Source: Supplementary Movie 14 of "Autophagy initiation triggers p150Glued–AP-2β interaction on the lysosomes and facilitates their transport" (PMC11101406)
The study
The authors use cultured cells to ask how mTORC1 inhibition and autophagy bear on the association between the dynactin subunit p150Glued and the AP-2 adaptor complex, and whether CLIP-170 and microtubule dynamics matter for it.

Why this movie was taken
Judging by file order, it belongs to a set (Movies 11-14) testing low-dose nocodazole (100 nM, 1 h) on microtubule plus-end markers in living Rat2 rat fibroblasts. The printed label is DMSO, so this is a vehicle control, not a nocodazole-treated cell. It could instead be the control of a similar CLIP-170-GFP set for rapamycin (Movies 17-18). Green is CLIP-170-GFP, a fusion of a protein that binds growing microtubule plus ends. Single panel, one channel. No clock is printed; the frame interval and scale bar length are not given in the text available.

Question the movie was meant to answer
How is CLIP-170-GFP distributed, and how does it behave over time, in vehicle-treated cells, as a baseline for comparison with drug-treated cells?

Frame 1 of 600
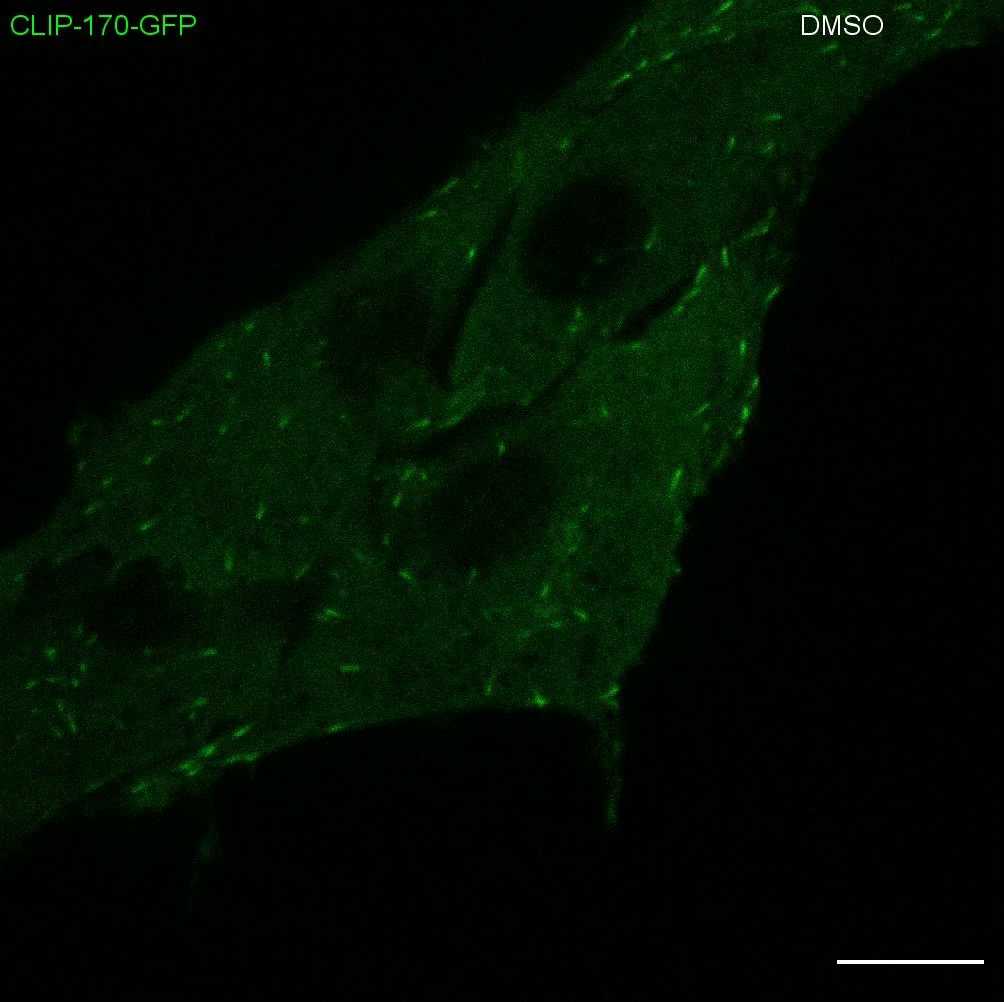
These Rat2 fibroblasts carry a dynamic microtubule network, read out here only through CLIP-170-GFP at its growing plus ends. In work on other cells, CLIP-170 uses its CAP-Gly domains to recognise EB1 and the tyrosinated tubulin tail, turns over quickly on the freshly built end, and can recruit dynactin through p150Glued. Each patch therefore lasts only while its microtubule grows: it should advance with the tip and fade when growth pauses or shrinkage begins. That makes it a sensitive reporter for low-dose nocodazole, which damps plus-end dynamics. These cells received only DMSO, so they should show the undisturbed baseline.

Many microtubules appear to be growing at this moment, since CLIP-170-GFP forms scattered short streaks throughout the cytoplasm, several lying nearly parallel to the cell margins, where microtubules probably bend along the cortex. A dimmer, diffuse signal marks the soluble pool that supplies the tips, and it is largely excluded from the nuclei. CLIP-170-GFP does not coat long stretches of microtubule, arguing against strong overexpression, which can bundle microtubules. More than one nucleus and narrow unlabelled clefts suggest closely apposed cells rather than one. A still frame cannot give growth direction or speed; movement of the streaks must confirm they are growing ends.

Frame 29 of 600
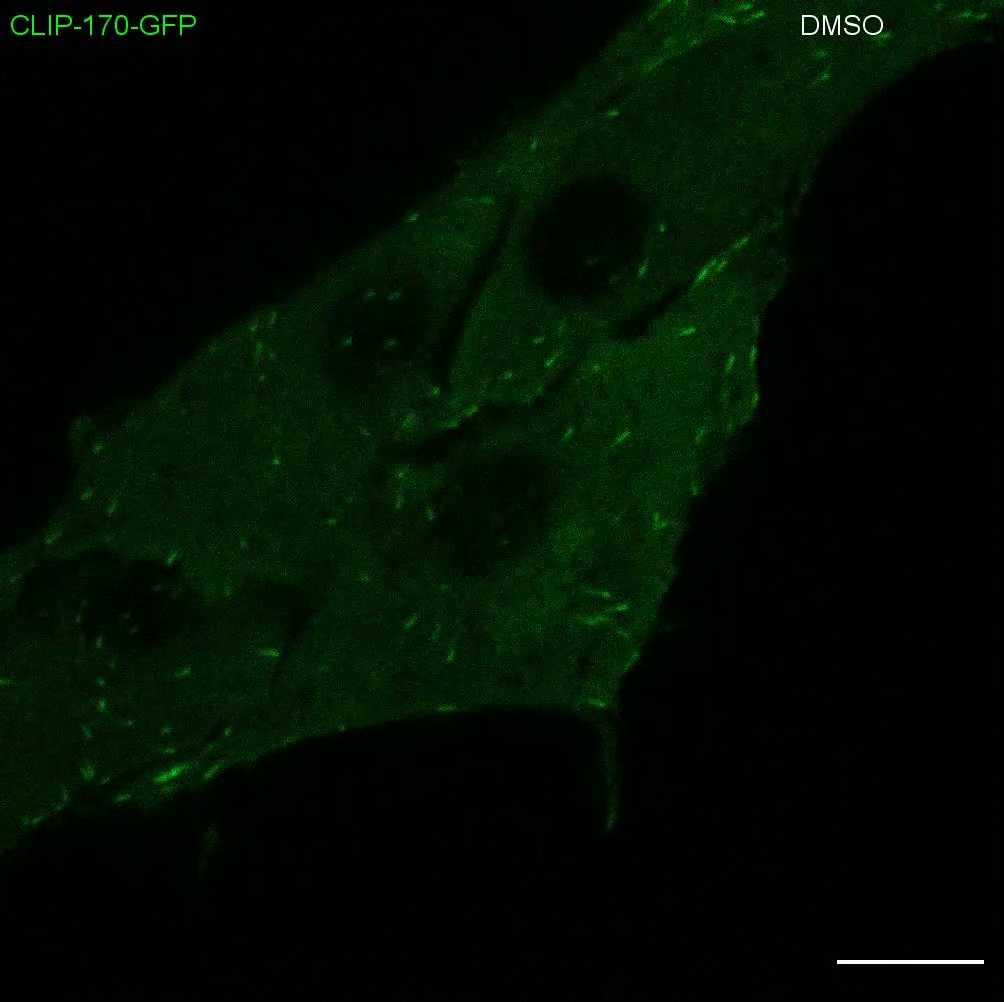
The microtubules are growing and turning over while the cells barely move. CLIP-170-GFP patches advance along their own long axes, as expected for growing plus ends, which settles the question left open by the first frame. One tip between the lower nucleus and the free margin keeps its streak shape and moves steadily outward over the second half of the interval. Most other streaks have been replaced, while the cell outline and thin protrusions stay put, so the change comes from tip growth and CLIP-170 exchange rather than cell migration.

Successive tips also appear along the same margin and along the cleft between cells, probably because the cortex or existing microtubules guide them. Several spots now lie over the nuclei, most clearly the upper-left one. These are probably tips in the thin cytoplasm above or below the nucleus, although a slight focus change could also have brought them into view. Growth rates cannot be given without the frame interval.

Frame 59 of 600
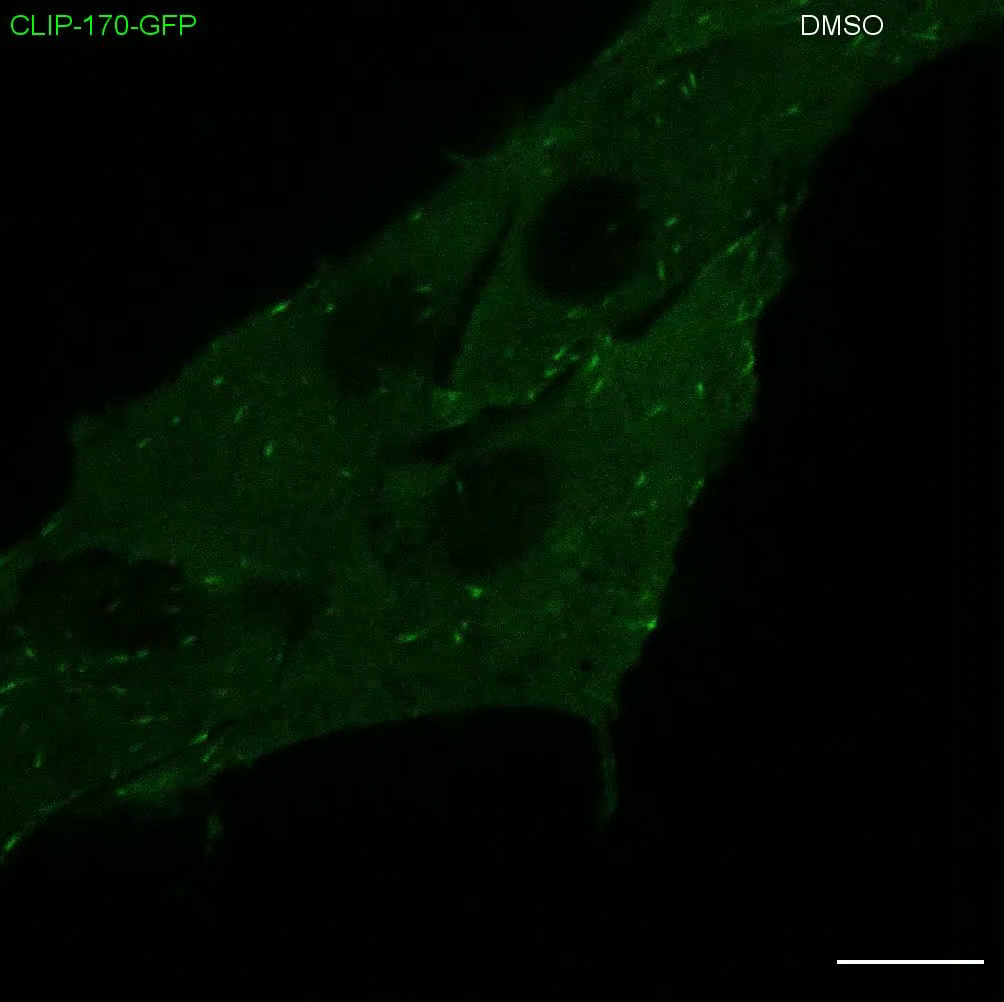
The microtubules keep growing, with only slightly fewer bright tips by the end, but where they grow shifts within tens of frames while the cell body stays put. Near the lower corner of the free margin, a group of CLIP-170-GFP streaks works its way outward, and by the end a bright tip sits right at the cell edge. These are probably microtubules growing until they meet the cortex.

Beside the lower-left margin, a dense group of streaks stays bright to about frame 45, then gives way to a diffuse patch. CLIP-170 has probably left those ends as growth paused or switched to shrinkage, although tips moving out of the focal plane would look similar. Meanwhile more tips gather in the cytoplasm between the two central clefts, roughly aligned with them, so new growth replaces much of what is lost elsewhere.

Spots over the nuclei come and go individually, which favours tips passing above or below them over one focus shift.

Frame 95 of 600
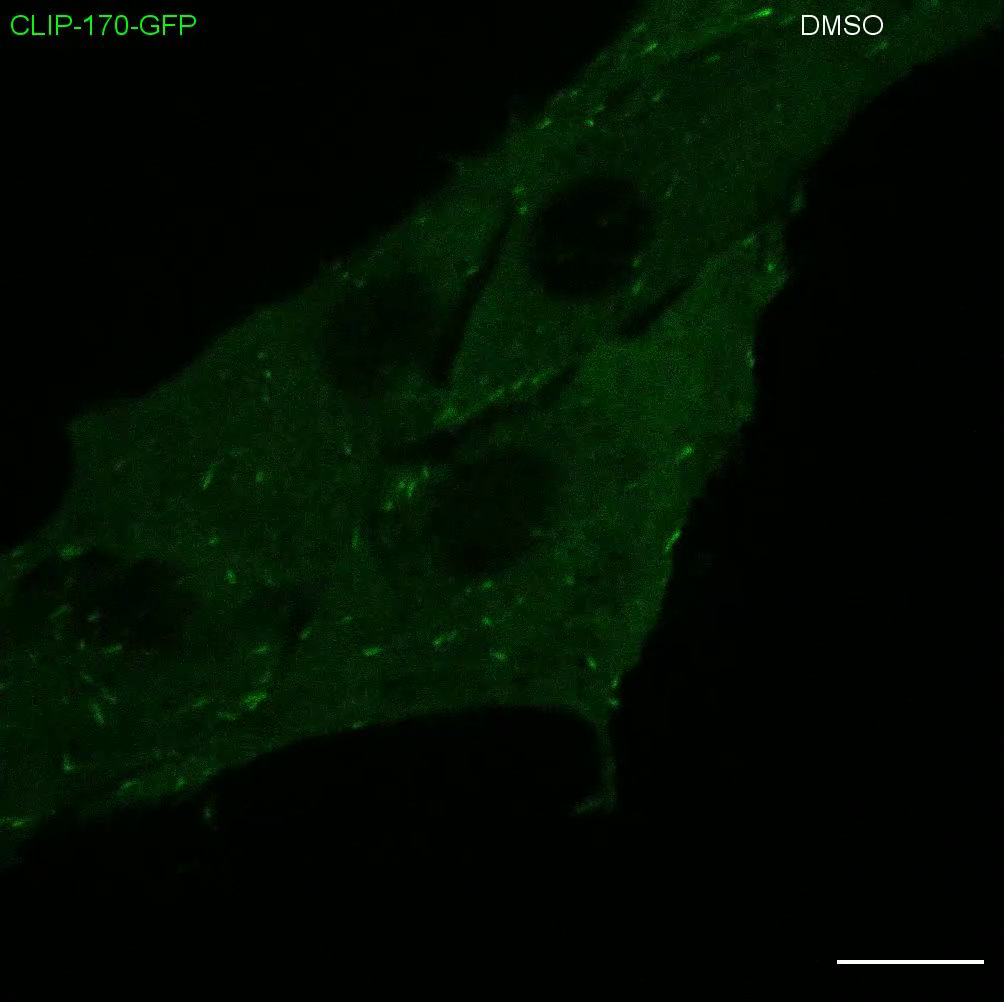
Some of the microtubule growth now looks organised around shared sites near the nuclei. Below the lower-left nucleus, CLIP-170-GFP tips gather by about frame 71, fan out as a star of short streaks through frame 83, then spread apart and thin out by frame 95. Individual tips can be followed moving away from the middle of the star, so this is a cohort of microtubules growing outward, probably from a centrosome or Golgi-associated site. Without a marker for either, the identity of the site is a guess.

A smaller cluster appears late beside the central nucleus, inside a faint patch of CLIP-170-GFP already present at frame 59, so that patch may mark another such site.

Along the central cleft, tips stay lined up in file while individual streaks change, ending as a beaded row. This supports repeated growth along a shared track, probably the cell edge or a microtubule bundle.

The main cell outline holds, but the thin spike at the lower corner bends at its end into a sideways hook by frame 95. Plus-end turnover remains the main activity, with the first edge remodelling at this protrusion.

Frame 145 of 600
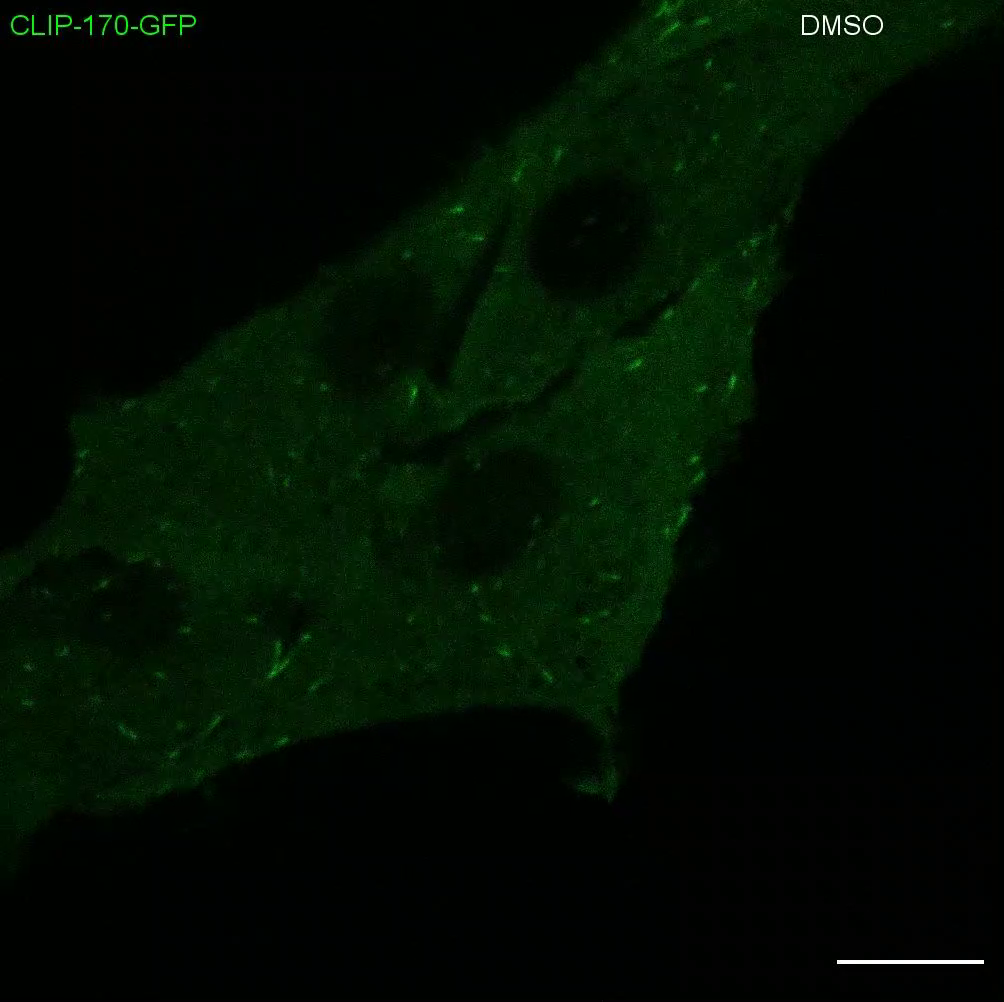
Growth beside the central nucleus proves to be a burst rather than a steady output. The clustered CLIP-170-GFP streaks there dim by frame 112 and are mostly gone by frame 120, yet the diffuse patch beneath them stays, with only a couple of tips returning near frame 128. The patch is therefore more lasting than the tips, as expected of a centrosome or Golgi region rich in microtubules, though this remains a guess.

As that burst ends, a group of tips appears between the same nucleus and the lower margin, densest at frame 112. Tips then lie progressively nearer that margin, forming a loose row along it by frame 137. This suggests a cohort growing outward, but the individual ends cannot be matched with certainty.

The central cleft also carries growth intermittently: its beaded row breaks up by frame 103, partly re-forms by frame 120, and is nearly empty by frame 145. The track probably persists while its growing ends come and go.

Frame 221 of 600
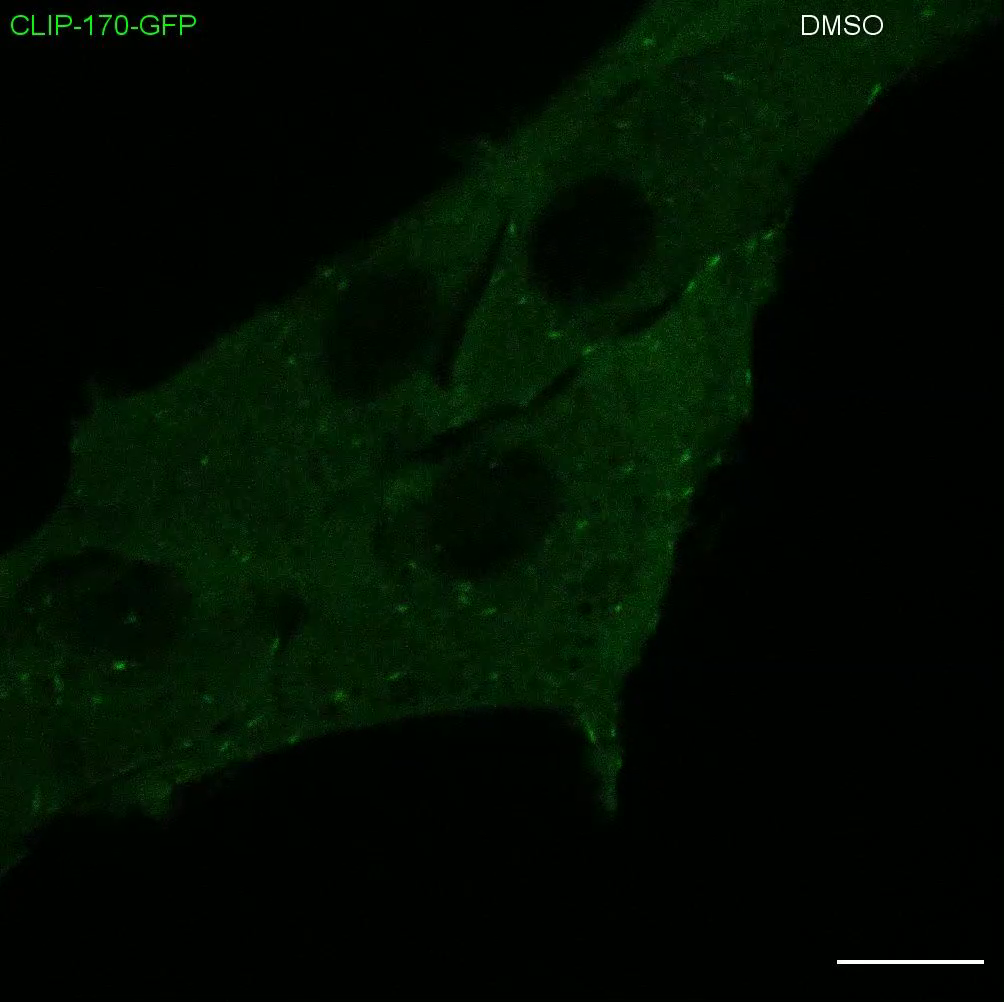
The microtubules keep growing in smaller numbers while the cell edge remodels. The lower corner protrusion changes from a short, hooked tip, through a cross-shaped foot near frame 170, into a straighter spike about one-tenth of the scale bar longer. CLIP-170-GFP tips lie inside it by frame 183 and at its base and along it at frame 221. Growing microtubules therefore enter the protrusion, but actin probably drives its extension; the ends may follow or stabilise it. Small bulges also form along the upper and lower-left margins.

Beside the central nucleus, tips cluster again around the diffuse patch at frame 158 and largely clear by frame 170, which supports repeated bursts from, or through, one site. The patch outlasts them but is fainter by frame 221. The central cleft regains tips by frame 196, and at frame 221 a row reaches toward the free margin, as expected of a reused track.

Bright tips fall by about a fifth over this interval while the soluble pool keeps its brightness. Bleaching alone would dim both, so fewer ends may be growing, each may bind less CLIP-170, or some may have left the focal plane.

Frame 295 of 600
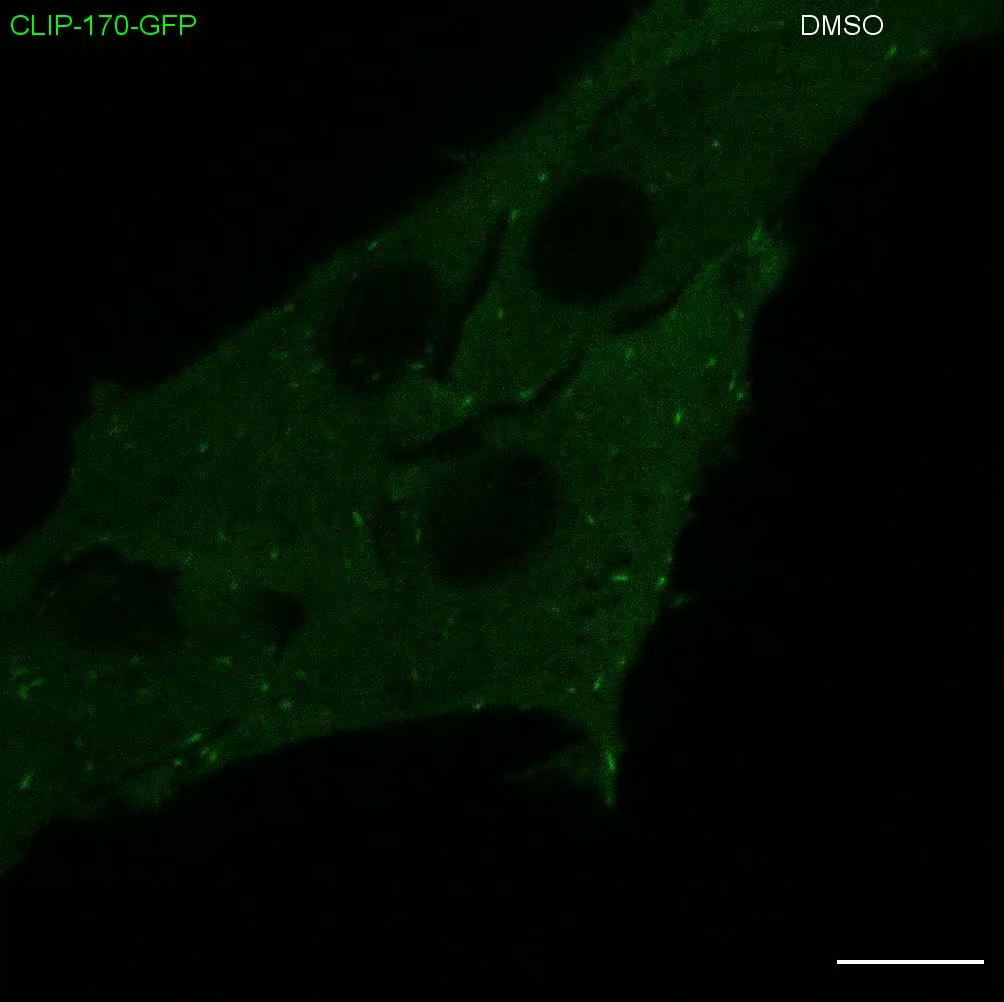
Microtubule growth and edge remodelling now coincide at two places on the cell border. Where the central cleft meets the free margin, CLIP-170-GFP tips curve around a small rounded area by frame 258 and crowd there through frame 283; by frame 295 the edge has become a short, ragged tuft. At the lower corner, the spike makes no lasting gain in length, but growing tips keep occupying it while a thin side veil spreads from it after about frame 258. Actin probably shapes both structures, with microtubules entering and perhaps stabilising them; CLIP-170 alone cannot show which leads.

Inside the cells, growth still comes in bursts. Tips gather beside the central nucleus at frames 258–270 and then thin out, while another group appears next to the upper-left nucleus by frame 283 and disperses by frame 295.

Across the field, tips recover only slightly from frame 221, by about a sixth at frame 270, and then slip back. They stay well below the level of the first hundred frames, so the thinning seen at frame 221 is part of a lasting decline with local bursts on top of it.

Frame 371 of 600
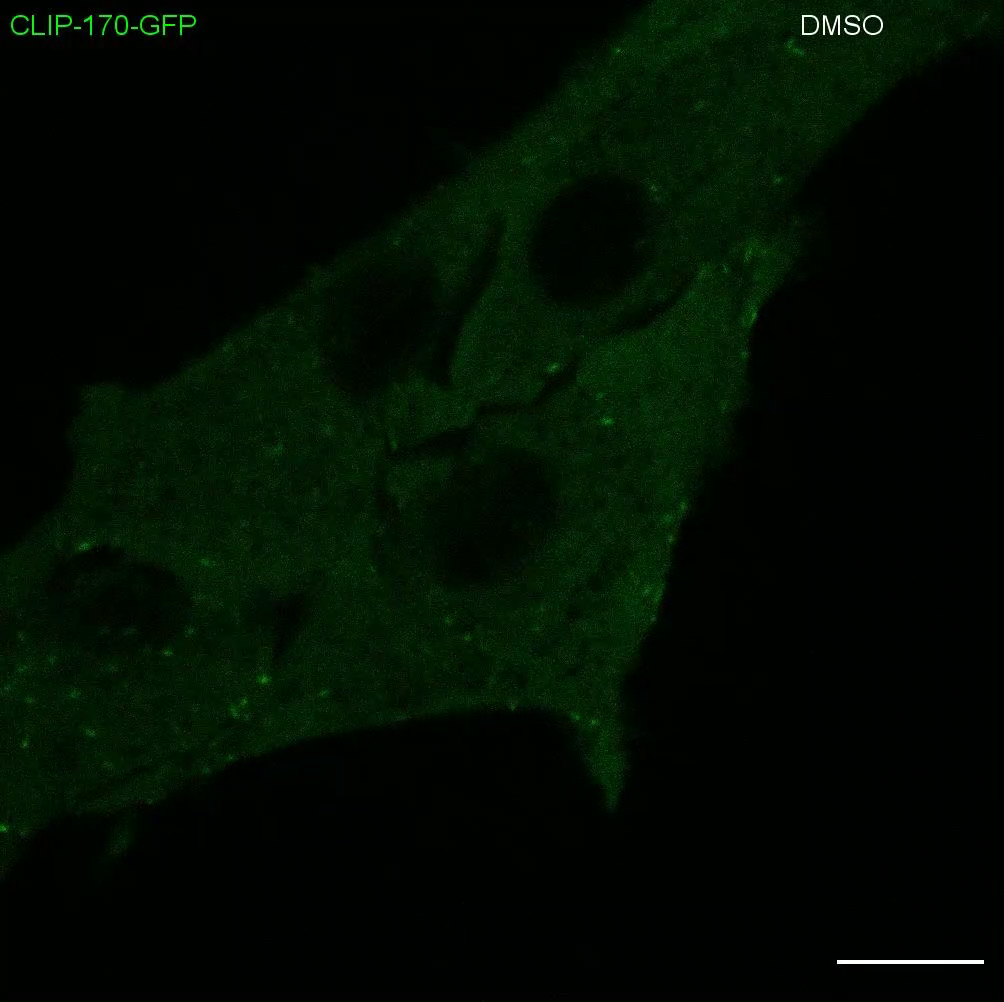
Microtubule growth continues but is slower and sparser, while the cell edge beneath it partly withdraws. At the lower corner, the side veil shrinks by frame 320 and the spike becomes a broader wedge. CLIP-170-GFP tips that occupied the spike at frame 295 are mostly at its base by frame 371. The tips ran along the spike rather than into the veil, so this does not test whether growing ends can hold such a veil out; actin turnover or loss of adhesion probably governs it. The ragged tuft at the mouth of the central cleft lasts longer, and tips keep lining the margin just below it.

Below the central nucleus, a small group of tips forms by frame 308, is densest around frames 320–333, then disperses, another brief local burst. The diffuse patch beside that nucleus remains with few tips.

In the lower-left cytoplasm, tips stay plentiful through frame 346, but by frame 371 many are short spots rather than streaks. Patches are shorter across the whole field too, and tips now advance about a quarter less per frame than in the first hundred frames. In other cells EB comet length rises and falls with growth speed (PMC8606533), so slower growth is a likely cause, although tilted ends or slight defocus could add to it.

